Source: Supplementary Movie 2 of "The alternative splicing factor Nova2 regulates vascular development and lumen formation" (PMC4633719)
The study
The authors ask whether Nova2, an alternative splicing regulator known from neurons, has a role in endothelial cells. They use cultured endothelial cells and zebrafish embryos in which nova2 is knocked down or mutated.

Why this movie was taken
It follows intersomitic vessels in the trunk of one living, anaesthetised Tg(fli1a:EGFP)y1 embryo injected at the one- to two-cell stage with a morpholino blocking nova2 translation. Companion movies show a control-morpholino embryo and one co-injected with morpholino-resistant nova2 mRNA. EGFP (green) marks endothelial cells. Single panel; head to the left, dorsal to the top. Intersomitic vessels arise from the ventrally located dorsal aorta; the dorsal longitudinal anastomotic vessel (DLAV) forms dorsally. Maximum projections of confocal stacks (60 µm thick, 5 µm steps, 40x water objective), one stack every 10 min from 22 hours post fertilization for about 15 h. The printed clock runs from 0 to 55,800 s. No scale bar.

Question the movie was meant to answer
How do the intersomitic vessels and their filopodia behave over time in an embryo with nova2 knocked down?

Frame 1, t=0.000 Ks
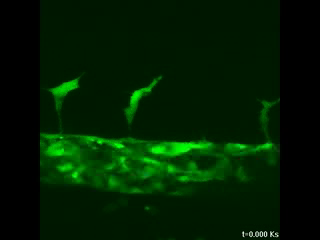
In the zebrafish trunk, endothelial cells leave the dorsal aorta at somite boundaries and climb dorsally between the somites. From other work, VEGF guides a filopodia-bearing tip cell at the front of each sprout while Notch restrains its followers. Stalk cells trail behind, and neighbouring tips eventually join as the DLAV. Nova2 controls alternative splicing, so blocking its translation tests whether endothelial cells need it to sprout, extend filopodia and connect; attributing any defect to Nova2 depends on the control and rescue movies.

At 22 hpf sprouting has begun but no DLAV exists. fli1a:EGFP marks the axial vessels, presumably aorta above and cardinal vein cells below, as a dense, incompletely separated band. Three sprouts have emerged. The most rostral has a broad cell body with short processes reaching both ways, held to the aorta by a thread-like stalk. The middle one leans caudally and dorsally, and its base is so thin that its link to the aorta is barely detectable. The most caudal is slimmer and forked at its tip. The middle and caudal sprouts stand about twice as far apart as the other pair, and only tiny protrusions rise from the aorta between them, so one sprout is probably delayed there.

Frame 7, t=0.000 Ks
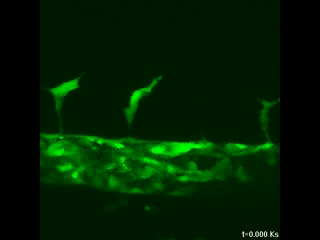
The endothelial cells have not visibly changed, because the clock still reads zero and this is the same 22 hpf time point held on screen. All three sprouts keep the same height, tip shape and thin bases, and the small protrusions on the aorta between the middle and caudal sprouts are unaltered; slight differences in texture within the axial vessels are compression, not cell movement. The stillness therefore says nothing about whether nova2 knockdown slows the tip cells or stabilises their filopodia. In other work, filopodia are described as rapidly extended and retracted (PMC7934951). The printed clock advances in 15 min steps, so successive stacks will sample filopodial turnover only coarsely, while showing net sprout growth well.

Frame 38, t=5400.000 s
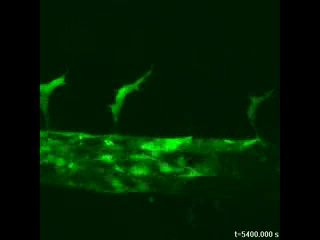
The tip cells keep extending dorsally over these 90 min, but slowly, and no new sprout joins them. Measured from the aorta, which removes the rostral drift of the whole trunk, the middle sprout gains only about a tenth of its height. It does so by lengthening its leading process, with a fine filopodium at the tip, while its cell body stays about as far from the aorta as before. Protrusion is therefore outpacing movement of the cell body. The caudal cell has risen a little and its base has thinned to an oblique thread. The rostral cell gains little, and its stalk is now barely traceable.

Bases this thin suggest that followers are not yet filling in behind the tips, though dim EGFP could hide slender links. In the gap between the middle and caudal sprouts, the aorta still bears only a tiny spike. The slow climb is not by itself a sign of impaired sprouting, because two well-formed sprouts of the control-morpholino embryo gain only about a twentieth of their height over the same 90 min. The control sprouts, however, stand on broad, bright stalks, so the thread-like bases are the clearer difference here.

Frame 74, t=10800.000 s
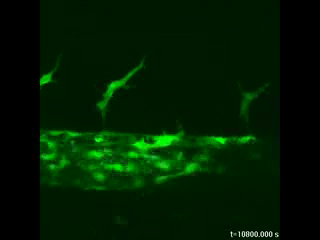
The tip cells keep sending protrusions dorsally while their rears barely advance, and a fourth sprout appears to be starting. By about 25 hpf the rostral tip has gained most relative to the aorta, replacing its blunt front with one slender dorsal process, although trunk drift now cuts off part of this cell. The middle cell gains about another tenth in height. Its bulk moves slightly dorsally but its rear stays put, so it becomes stretched and slimmer. The caudal cell extends a second, rostrally directed filopodium, making a clear fork. Tip cells can therefore still protrude after knockdown, but their basal links remain thread-like or untraceable, with no thick stalk visible behind them.

Midway along the wide gap, a bright aortic cell gradually raises its caudal end above the vessel, ending with a faint dorsal protrusion. This supports delayed initiation there, perhaps as VEGF signalling recruits a late tip cell, though whether it will persist is unclear.

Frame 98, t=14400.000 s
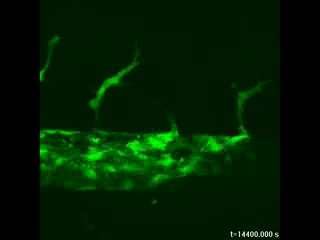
By about 26 hpf the aorta is supplying new sprouting material at two sites. The suspected fourth sprout has persisted: the bright aortic cell's caudal end now rises as a short, tapering protrusion, with faint filopodia reaching dorsally and rostrally, though its bulk stays in the aorta. Beneath the caudal tip cell, an aortic cell lifts its end into a peak that meets the thread-like base, giving a continuous link. This is probably a follower starting to enter, or the tip cell's own rear filling out, and it weakens the earlier impression that no stalk was forming.

The established tips behave unevenly. The rostral process gains most, about a quarter in height, and ends in a broader, caudally bent tip. The middle cell gains about a sixth by forking into fine dorsal filopodia, but its body and rear hardly advance and its base remains a thread. The caudal cell gains little height, its rostral branch thinning to a faint filopodium. Knockdown thus leaves protrusion and late initiation possible, while cell body advance stays slow.

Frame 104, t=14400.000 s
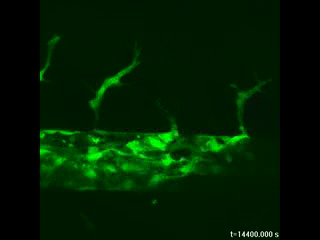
The endothelial cells have not moved or grown, because the clock still reads 14,400 s and this is the same 26 hpf time point held on screen. The picture has only sharpened as the compression refined, so finer structures are easier to read.

The caudal tip cell's thinned rostral branch is still joined to the cell body, and a second faint filopodium points dorsally beside the main caudal process. This tip cell therefore still explores several directions. The emerging fourth sprout carries a faint filopodium slanting dorsally and rostrally, reaching over half the caudal sprout's height, although its bulk remains in the aorta. This strengthens the case that knockdown leaves filopodia formation possible even where cell body advance lags. Within the axial vessels, a thin lengthwise endothelial strand is now distinct, perhaps marking the aortic floor against the developing vein.

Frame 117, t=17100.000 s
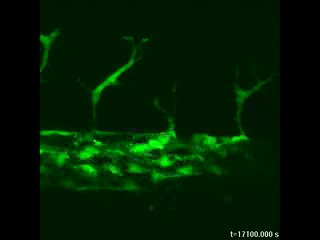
The two leading tip cells have switched from climbing to branching along the body axis. The middle cell's tip now splits into one rostral and one caudal arm, and the rostral cell's tip has widened into a similar fork at about the same dorsal level. In other embryos, tips branch this way where the DLAV will form, so these cells have probably reached that level; no neighbouring tips touch yet. The middle cell's blunt rear narrows and shifts dorsally, putting out a rostral filopodium, so its body is finally following, but its base remains a thread.

The caudal cell redirects its filopodia dorsally without moving its body. The aortic peak beneath it has shrunk, which weakens my earlier suggestion of an entering follower. The fourth sprout extends a swollen-ended rostral process and probably a faint dorsal one, while its bulk stays in the aorta. Knockdown thus still permits tip branching, but stalks remain thin and growth uneven between sprouts.

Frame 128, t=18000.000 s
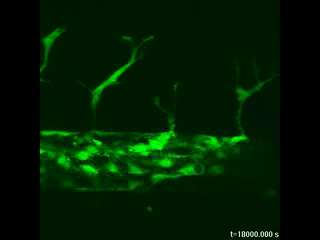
Over these 15 min the endothelial cells work mainly through their tips, while their bodies and rears stay put. The rostral tip cell loses its fork: the rostral arm withdraws to a blunt shoulder and the caudal arm thickens and lengthens, so it has probably committed to one direction. The middle cell keeps both arms, and its caudal one lengthens. Such growth along the body axis fits a search for neighbours at the DLAV level, but wide gaps remain and nothing has joined.

The caudal cell lengthens its two dorsal filopodia without raising its body. The fourth sprout's dorsal process, only probable before, is now a continuous thin filopodium with a swollen tip, while its bright cell body remains in the aorta. No follower has visibly thickened any stalk. After knockdown, then, filopodia still extend and retract, and the visible lag is in cell body advance and stalk filling.

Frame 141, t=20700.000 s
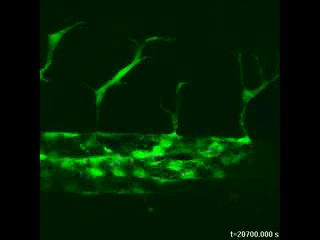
Over these 45 min, the two leading tip cells both commit to growing caudally. The rostral cell draws its caudal arm into a longer, thinner process. The middle cell first extends its caudal arm, then withdraws the rostral one to a faint remnant. Choosing one arm probably means adhesion and actin assembly are stabilising it, but neither tip has reached a neighbour. The caudal cell's steepest filopodium lengthens and divides finely, without its body rising.

The fourth sprout turns over too: its rostral process loses its swollen end, while its dorsal tip thickens and bends caudally. The bright aortic mass beneath it has sunk away from the roof, leaving the sprout on a small peak. My earlier view that this mass is the sprout's own cell body is therefore doubtful; it may be a separate aortic cell.

A dark space now separates the aortic roof from a more continuous floor, probably the clearing lumen. Stalks remain threads, so after knockdown the tips remain dynamic while the cell bodies still barely advance.

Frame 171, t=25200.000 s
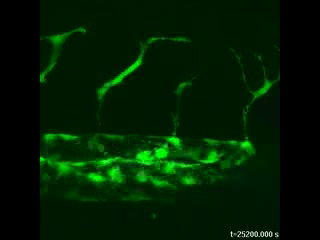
The middle sprout's leading endothelial cell appears to divide, the first division seen here. Its side filopodia withdraw, its body gathers into a bright, thick spindle, and by 24,300 s two compact masses lie end to end across a narrow dark gap, with only a thread leading to the tip. Within 15 min they elongate into an almost continuous strand and the thread refills, as expected of daughters respreading after cytokinesis. The caudal arm keeps lengthening throughout, so leading-edge growth continues. Knockdown therefore does not block division in this sprout, which probably gains a cell without an aortic follower.

The caudal cell's body finally moves dorsally and caudally along its main process, drawing out a longer stalk; bodies are thus slow, not immobile. The fourth sprout loses its rostral process as its tip thickens, and a bright cell settles at the aortic roof beneath it, perhaps a follower that has not entered. The rostral cell now shows arms in both directions, though trunk drift helps reveal one. No neighbours touch.

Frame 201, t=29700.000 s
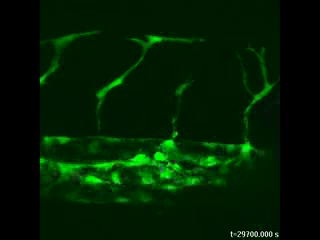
The middle sprout's presumed daughters are now separating, which strengthens the division reading. The continuous strand thins in its middle as material gathers at the dorsal fork and at the rear, probably giving a leading cell and a trailing stalk cell. The leading part regrows a rostral arm by 27,000 s while its caudal arm lengthens. With the rostral cell's caudal arm also advancing, the gap between these two sprouts roughly halves, but they do not touch. The rear part fills out the thread toward the aorta, although no link to the roof is resolved.

The caudal cell nearly loses its rostral branch and then rebuilds it. At 26,100–27,000 s the branch gathers into a bright swelling with only faint traces above and below, and by 27,900 s it is continuous again. The cell's main dorsal process and stalk then thicken as its body slims, so cell material is being redistributed with little net climb.

The fourth sprout stalls. Its tip filopodia shorten, and its lower stalk condenses into beads just above the roof, perhaps a weakening or retracting link. The bright aortic cell beneath shifts rostrally without entering, so it is less likely to be a follower. After knockdown, stalk filling is thus possible but uneven between sprouts.

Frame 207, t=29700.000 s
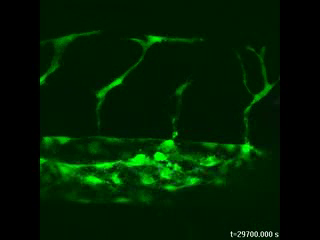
The endothelial cells have not moved, because the clock still reads 29,700 s and this is the same time point, about 30 hpf, held on screen while the compressed picture sharpens. The rostral and middle tips are still separated by a gap, and the middle sprout's stalk still has no resolved link to the aortic roof, so neither connection was merely hidden by poor image quality.

The sharper view refines the fourth sprout's base: its lowest bead sits almost against the rounded, bright cell in the aortic roof, while only a faint thread joins the beads to the tip. The beads may be a thinning link or cell fragments, and the roof cell remains a possible, though unproven, follower. At the caudal sprout's base, the bright aortic cell meets the stalk and has a short caudal process, making this the best-anchored stalk in view. None of this shows how knockdown affects filopodial turnover.

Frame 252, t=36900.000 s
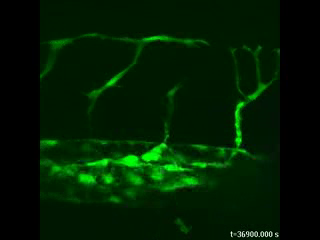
The rostral and middle sprouts have now joined, forming the first DLAV segment in view. Their opposing arms are bridged by a thread by about 31 hpf, which fills into a continuous strand and persists, as expected if the tips adhered and stabilised a junction; a lumen cannot be judged. The middle sprout's base instead fades to a tapering stub, so this vessel is joined dorsally while its link to the aorta remains unresolved.

The caudal sprout gains material from below. A bright cell stretches obliquely up the axial vessel wall, the stalk thickens, and by 36,000 s the bright base has emptied to a thin link. This is probably an aortic follower entering, though a venous origin cannot be excluded. It is the clearest stalk filling so far.

The fourth sprout stays short. Its beads merge into a thin continuous base, weakening my idea of a retracting link, while the bright cell beneath tapers toward it without entering. Knockdown thus permits fusion and recruitment, but unevenly.

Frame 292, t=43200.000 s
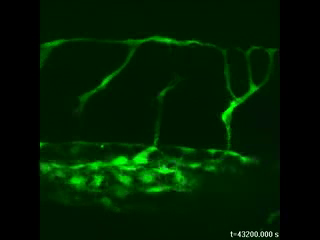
The caudal sprout joins its own branches, and the DLAV then extends caudally to meet it. Its first and second branches are linked by a thin dorsal arch by 38,700 s, and its second and third become linked at about 40,500 s, so its three branches enclose two loops. The first arch thins to a faint trace by 43,200 s while the second fills out; such extra connections could be awaiting pruning, though a projection cannot prove contact. Between the middle sprout's arm and the caudal sprout's most rostral branch, a faint thread appears by about 33 hpf and becomes a continuous strand by 34 hpf, probably as the tips adhere and build a junction.

The presumed follower in the caudal sprout has cleared the axial vessel. Its elongated body compacts and climbs, quickly at first, to just below the branch point. Since it leaves only a thin basal link, the stalk filling I described was largely a cell passing through.

The new strand bypasses the fourth sprout, which stays short and dim while the bright aortic cell still reaches its base without entering. The middle sprout's ventral stub shortens. After knockdown, dorsal fusion thus outpaces building of the vessels' aortic ends.

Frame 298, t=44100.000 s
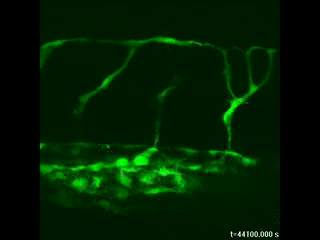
At about 34 hpf the vessel network holds its connections, and the clearest activity is in the caudal sprout, where the presumed follower reaches the branch point. Over these 15 min its bulk shifts dorsally: the lower bulge slims slightly, while the cell's front thickens at the fork and shows a few tiny spikes. It is probably moving into or spreading across the junction, but no cell has yet filled the thin link it left to the aorta.

Under the fourth sprout, the bright axial-vessel cell has a rounder body and a narrower process, still reaching the sprout's base. Cell material is therefore not moving up into this sprout, which stays short and dim; the rounding could be slight contraction or a turn in the cell's orientation, and one step cannot show division. Both DLAV joins and the caudal loop persist, as does the middle sprout's unresolved ventral end. After knockdown, dorsal connections thus remain better established than aortic ones.

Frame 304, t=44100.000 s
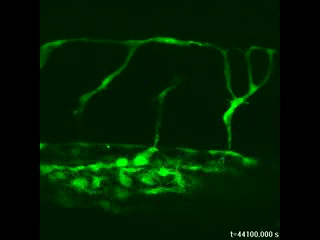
The endothelial cells have not moved, because the clock still reads 44,100 s and this is the same 34 hpf time point held on screen as the compressed picture sharpens. Filopodial turnover therefore cannot be judged here.

The clearer view shows that the fourth sprout, though short and dim, is not inactive at its front: its tip splits into fine dorsal filopodia, and a faint one leaves its bend rostrally. Its weakness after knockdown thus looks less like a loss of protrusion than a lack of cell material behind the tip. The bright cell below ends in a compact cap against the sprout's base, but its body remains in the axial vessel.

The presumed follower at the caudal fork bears short spikes in both directions, consistent with a cell still probing its surroundings. The thinned arch between the first and second caudal branches is still faintly traceable, so that link is weak but not yet clearly lost. The middle sprout's ventral end is a small rostral foot, still without a resolved aortic link.

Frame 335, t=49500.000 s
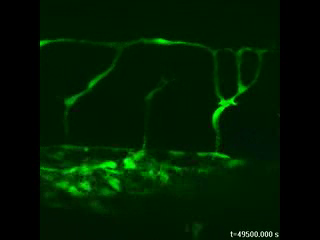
The middle sprout is now rebuilding its aortic end from above. Its small rostral foot disappears, and a thin ventral process grows steadily from the cell's rear, covering most of the distance to the aortic roof by about 36 hpf, though contact is still unresolved. This reverses the earlier shortening of its ventral stub and probably reflects a stalk cell reaching back toward the aorta.

In the caudal sprout, the follower's spikes broaden into short arms along the body axis while its bulk stays just below the fork, so it is spreading rather than climbing. A fine strand crossing the aorta beneath this sprout becomes visible and then fades, perhaps a trailing process. The faint arch between the first and second branches strengthens again, supporting a second loop, and the DLAV strand smooths.

The fourth sprout keeps its height but dims and thins, and the bright cell below still has not entered. Its tip segment loses about 40% of its brightness while the neighbouring DLAV does not dim, so general bleaching is an unlikely cause; a shift out of the imaged depth may contribute. After knockdown, aortic connections can thus still be repaired, but late and unevenly.

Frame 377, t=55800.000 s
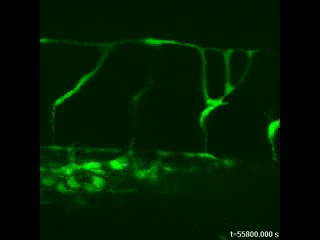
By about 37.5 hpf the endothelial cells are consolidating their dorsal connections, while aortic ends stay weak. The DLAV persists, and the arch between the first two branches of the caudal sprout is now a continuous thin strand, so both loops persist unpruned. The follower there slims and its arms merge into one bar below the fork, leaving only a thread to the aorta. The middle sprout's rear slims as material moves into its ventral process, which still has no resolved contact with the roof.

The fourth sprout fades further but may finally be linking to the DLAV. By 51,300 s the DLAV puts out a small spur toward it, the sprout's tip sends a filopodium dorsally, and from about 53,100 s a barely visible thread spans the gap, at the limit of detection. The bright cell below loses most of its process to the base, making my follower idea unlikely.

From about 52,200 s a strand links the aortic floor region to the roof and broadens, ending slightly above it. It may be a venous secondary sprout, since in other embryos these leave the cardinal vein from about 30–32 hpf (PMC6737902), though projection prevents proof. Drift reveals part of another sprout caudally, bright and cut off by the edge of the view, so its height cannot be judged. After knockdown, vessels thus connect but remain thin, branched and uneven.

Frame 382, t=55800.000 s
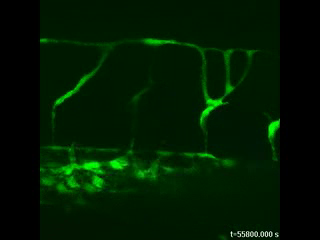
The endothelial cells have not moved, because the clock still reads 55,800 s and this is the same time point, about 37.5 hpf, held on screen as the compressed picture sharpens. Filopodial turnover therefore cannot be judged.

The clearer view refines one earlier reading: the middle sprout's ventral process continues as a very faint thread almost to the aortic roof, so its aortic link is probably nearly restored, though a projection cannot prove contact. The fourth sprout is still traceable from a small peak on the roof through a dim stalk to its bent tip, and its dorsal filopodium can be followed, at the limit of detection, to just beneath the DLAV. It looks poor in cell material rather than lost, and may be making a hair-thin dorsal link. The most caudal sprout bears fine filopodia directed dorsally and rostrally, so this tip or branch point too still protrudes after knockdown; the rest of the cell lies beyond the view, so whether it lags is unknown. The strand crossing the aorta ends in a small point just above the roof, which fits a venous sprout without proving its origin.

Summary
Endothelial tip cells leave the dorsal aorta and explore with filopodia. Stalk cells normally follow, and neighbouring tips join as the DLAV. In this nova2 morphant, three sprouts with thread-like bases are present at 22 hpf (0 s), and a delayed fourth emerges between the middle and caudal ones by about 26 hpf (14,400 s). For hours the tips extend, retract and branch while cell bodies lag. By 17,100 s the leading tips turn along the body axis. Near 24,300 s the middle sprout's leading cell probably divides, and its daughters separate. The rostral and middle sprouts join at about 31 hpf (32,400 s). A presumed follower enters the caudal sprout from the axial vessels, this sprout's branches link into two loops, and the middle sprout meets it by about 34 hpf. The DLAV bypasses the fourth sprout, which stays short and dim until a barely visible thread may link it dorsally from about 53,100 s. By 55,800 s the dorsal strand and both loops persist, and the middle sprout has nearly restored a thin aortic link.

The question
After knockdown, vessels still sprout, extend filopodia, branch and fuse, but unevenly, with thin stalks and weak aortic ends. Filopodia persist throughout, including on the stunted fourth sprout (44,100 s). The lag in cell bodies shows best at 0–20,700 s, and fusion at 32,400–43,200 s. The control-morpholino movie helps separate these features. Its sprouts also grow slowly and unevenly at first, and its leading tip reaches DLAV level at about the same time (17,100 s). Its stalks, however, are broad and bright down to the aorta during the first six hours, and two neighbouring tips join by about 27,900 s. Thin stalks are therefore the clearest difference, and fusion is perhaps somewhat later. The rescue embryo forms continuous vessels and joins its tips early, but its sprouts begin more advanced, so timing cannot be compared directly. With one embryo per condition, 15 min between clock readings and projected stacks, filopodial turnover, contact, lumens and dependence on Nova2 remain uncertain.

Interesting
The caudal sprout keeps three dorsal branches, closed into two loops that persist to 55,800 s, though the first arch nearly disappears around 43,200 s. In the control embryo one side branch also closes a loop, at about 28,800 s, but it opens by about 31,500 s and withdraws to a stub. The morphant could therefore be poor at pruning rather than unusual in branching. I am confident of the branches and moderately sure of the loops. Longer imaging of many embryos with junction and flow markers would test it.

The middle sprout joins the DLAV while its aortic link is unresolved, then grows a ventral process (44,100–55,800 s). Stalk cells may rebuild aortic connections from above. The growth is clear, but the earlier gap may be an unresolved thread. A membrane reporter and finer z-steps would tell.

The fourth sprout keeps filopodia but gains little cell material, although a bright cell reached its base for hours. Protrusion and cell supply may thus be separable. Moderately sure: its neighbours stay bright, so bleaching is unlikely, but depth could explain its dimming, and the bright cell may be unrelated. Nuclear labelling and transplanting morphant cells into control hosts would show whether cells fail to enter, and whether the defect is endothelial.

